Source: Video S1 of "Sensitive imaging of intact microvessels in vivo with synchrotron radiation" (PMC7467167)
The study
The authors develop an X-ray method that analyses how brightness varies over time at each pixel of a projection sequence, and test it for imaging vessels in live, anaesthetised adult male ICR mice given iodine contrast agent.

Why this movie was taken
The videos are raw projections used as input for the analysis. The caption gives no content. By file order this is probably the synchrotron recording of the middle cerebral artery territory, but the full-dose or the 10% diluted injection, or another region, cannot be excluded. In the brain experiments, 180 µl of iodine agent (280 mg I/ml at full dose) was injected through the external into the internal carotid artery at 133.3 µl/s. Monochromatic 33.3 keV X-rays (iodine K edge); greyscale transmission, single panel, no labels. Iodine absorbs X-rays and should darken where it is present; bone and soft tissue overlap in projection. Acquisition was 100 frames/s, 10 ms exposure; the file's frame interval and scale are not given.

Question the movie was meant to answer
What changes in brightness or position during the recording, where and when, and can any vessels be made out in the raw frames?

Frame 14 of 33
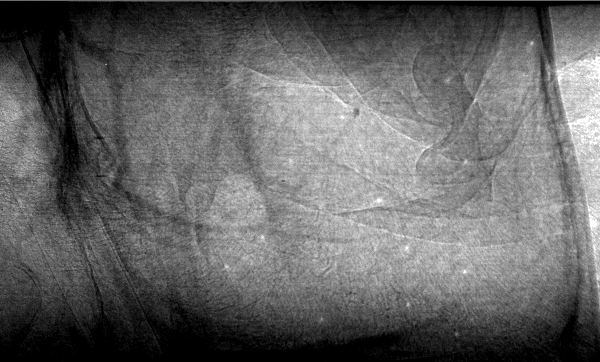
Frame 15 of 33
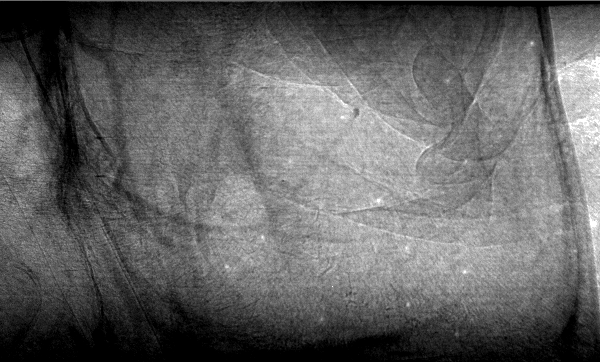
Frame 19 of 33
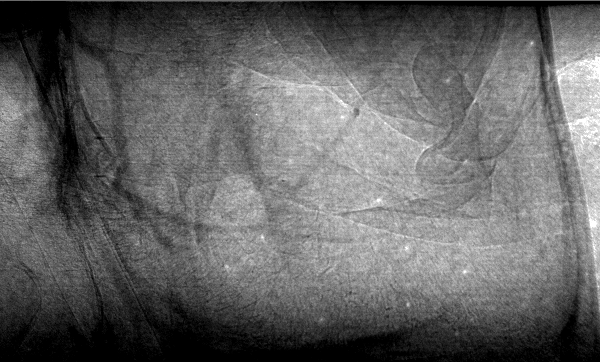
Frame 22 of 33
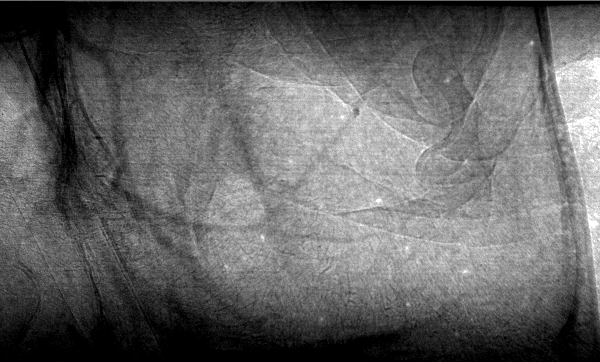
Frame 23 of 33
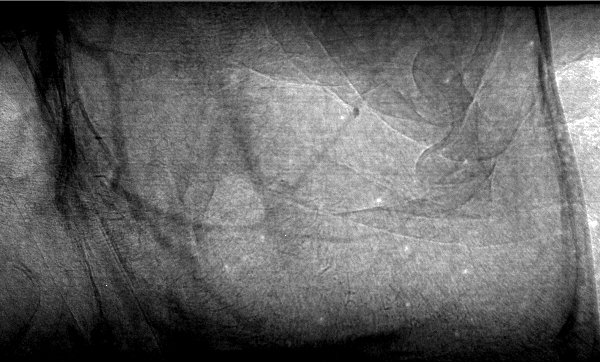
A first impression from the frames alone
One branch fills, empties and refills while its parent arteries stay opaque. Seen: iodine enters this branch around frame 11, is lost by frame 12, surges back at frames 15-16, and then rises and falls with peaks near 11, 16, 22 and 28. The carotid trunk and curved artery hold or gain contrast meanwhile, and the tissue edges are still at the first reversal, so neither bolus washout nor motion explains it. Known: circle of Willis segments can be fed from two ends. Inference: iodinated carotid blood and plain blood from another source meet here, and their boundary moves back and forth with pressure. A communicating artery joining the posterior cerebral artery would fit. An anterior cerebral artery meeting plain blood from the opposite carotid would fit as well, since the movie does not identify the vessel. Such a moving watershed in a live mouse brain is the most informative event in the recording.

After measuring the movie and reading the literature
Plain blood repeatedly displaces iodine in brain artery
During one X-ray dye injection into the carotid of a live mouse, one brain artery (probably the anterior cerebral) twice lost its dye and refilled, then dimmed twice more, while the artery feeding it stayed dark, as if dye-free blood entered from a second source partway along it.

What cannot be tested comes first. There is no ECG, injection pressure, known frame interval, contralateral occlusion or second recording of this vessel. The finding rests on one injection in one mouse.

Subtracting the last, essentially iodine-free frame shows iodine filling a wide trunk, the internal carotid, the middle cerebral artery and a branch running downward from the carotid's division. That branch behaves differently. It begins to fill at frames 10-11, is empty at 12-13, and fills strongly by 15-17. At 18-19 it is cut: the first part stays dark, the part from the kink onward is empty, and a detached length of iodine moves away. It is whole again by 20-21. Two later lows, at 24 and 30, are partial and mostly confined to a knob at the kink.

So there are four lows: two complete and two partial. The complete losses are about 12 and 16 noise SD. The knob cycles every 5.75 frames with amplitude 0.097; no vessel-free control of 114 exceeds 0.017. The carotid and the bend show no consistent matching dip. Breathing repeats every 17 frames, and tissue is still or nearly so at both complete losses.

The pattern points to a second inlet at the kink. In the first event the iodine leaves the stub although the parent is opaque, and it does not reappear downstream (5.7 units lost, -0.4 +/- 1.07 found). In the second the dark column shortens from beyond the kink to 48 px, then lengthens to 64 px, while clearing travels distally. Plain blood therefore ran back toward the origin in two of four lows. The first reader's moving boundary is supported for those two; afterward the stub stays full.

Several results count against a stronger claim. Later dips hardly reach the channel past the kink. The middle cerebral artery shows no dilution at 12-14, so any reversal was small, and it dips by about 8% at the later lows, so a slight shared fluctuation is possible. Evidence for side-by-side streams is only moderate.

The likeliest anatomy is two anterior cerebral arteries joining in the azygos artery, with contralateral blood as the plain source; this is inferred from direction and known anatomy. Heartbeat timing is possible only if the file was thinned; pump pulses are not excluded.

The paper's seven figures include this branch, drawn continuous in Fig. 3(e), with no mention found of the event. The principle is known: contralateral supply of the azygos artery and backward flow in the proximal anterior cerebral artery. What is left as new is seeing the boundary move frame by frame, under forced injection and not resting physiology.

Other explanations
1. Posterior communicating/PCA meeting basilar blood: same physics, other vessel. The branch leaves the ICA/MCA division away from the inner-ear side, and another branch at (110,40) suits that role better. About 0.15.
2. Pulsed iodine supply: predicts the same dips in the parents. ICA and bend do not; the first MCA stretch dips by about 8%, far too little for complete loss in the branch but not zero. About 0.06.
3. Motion, baseline or noise: event 1 is still and event 2 nearly so; 114 control spots never exceed 0.017 against 0.097. Frame 24 alone is less secure. About 0.02.
4. Frames out of order: other vessels fill steadily through the same frames. About 0.01.
5. Local vasospasm: does not predict a detached bolus or repeated lows at a knob. About 0.02.
Timing, separately: pump pulses instead of heartbeat about 0.3, undetermined 0.2. At 10 ms per frame the cadence would be about 17 Hz, too fast for a mouse heart; a file thinned two- to three-fold gives about 6-9 Hz, which would fit. Thinning of this file is untested.

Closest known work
Nearest: PMC9232412 (opened), rodent collateral review. Same: both ACAs join in an azygos artery, and when ipsilateral carotid supply fails the contralateral ACA feeds the azygos forward and the ipsilateral proximal ACA backward. Differs: sustained rerouting after occlusion. Left as new: a frame-by-frame iodine view of the boundary during one injection.
PMC6284140 (opened): contralateral ICA via the anterior communicating artery influences carotid angiography enhancement; human, no time course.
PMC7329977 (opened): contrast pulsatility from mixing with cardiac flow, weaker at higher injection rate; pig liver artery.
PMC11288949 (opened): bench model, communicating-artery flow inverts after occlusion.
PMC3299776, PMC5673661 (opened): synchrotron angiography of rat cerebral arteries; passages read concern diameter and elasticity.

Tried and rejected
Rejected by measurement: tissue motion, baseline choice, repeated frames, noise, forward escape of the frame-11 iodine within view. Corrected from my first version: frames 18-19 do include a boundary retreat of about 25 px; the streaming claim is weakened; the slight MCA dips are reported. Early control strips crossed other vessels and the 62-90 px strip straddled the knob, so vessel-free controls and a separate knob box were used. Dating S1 from breathing in S3 (5.5 frames vs 20 samples in Fig. 1j) cannot be transferred with certainty. Searches gave mostly human case reports.

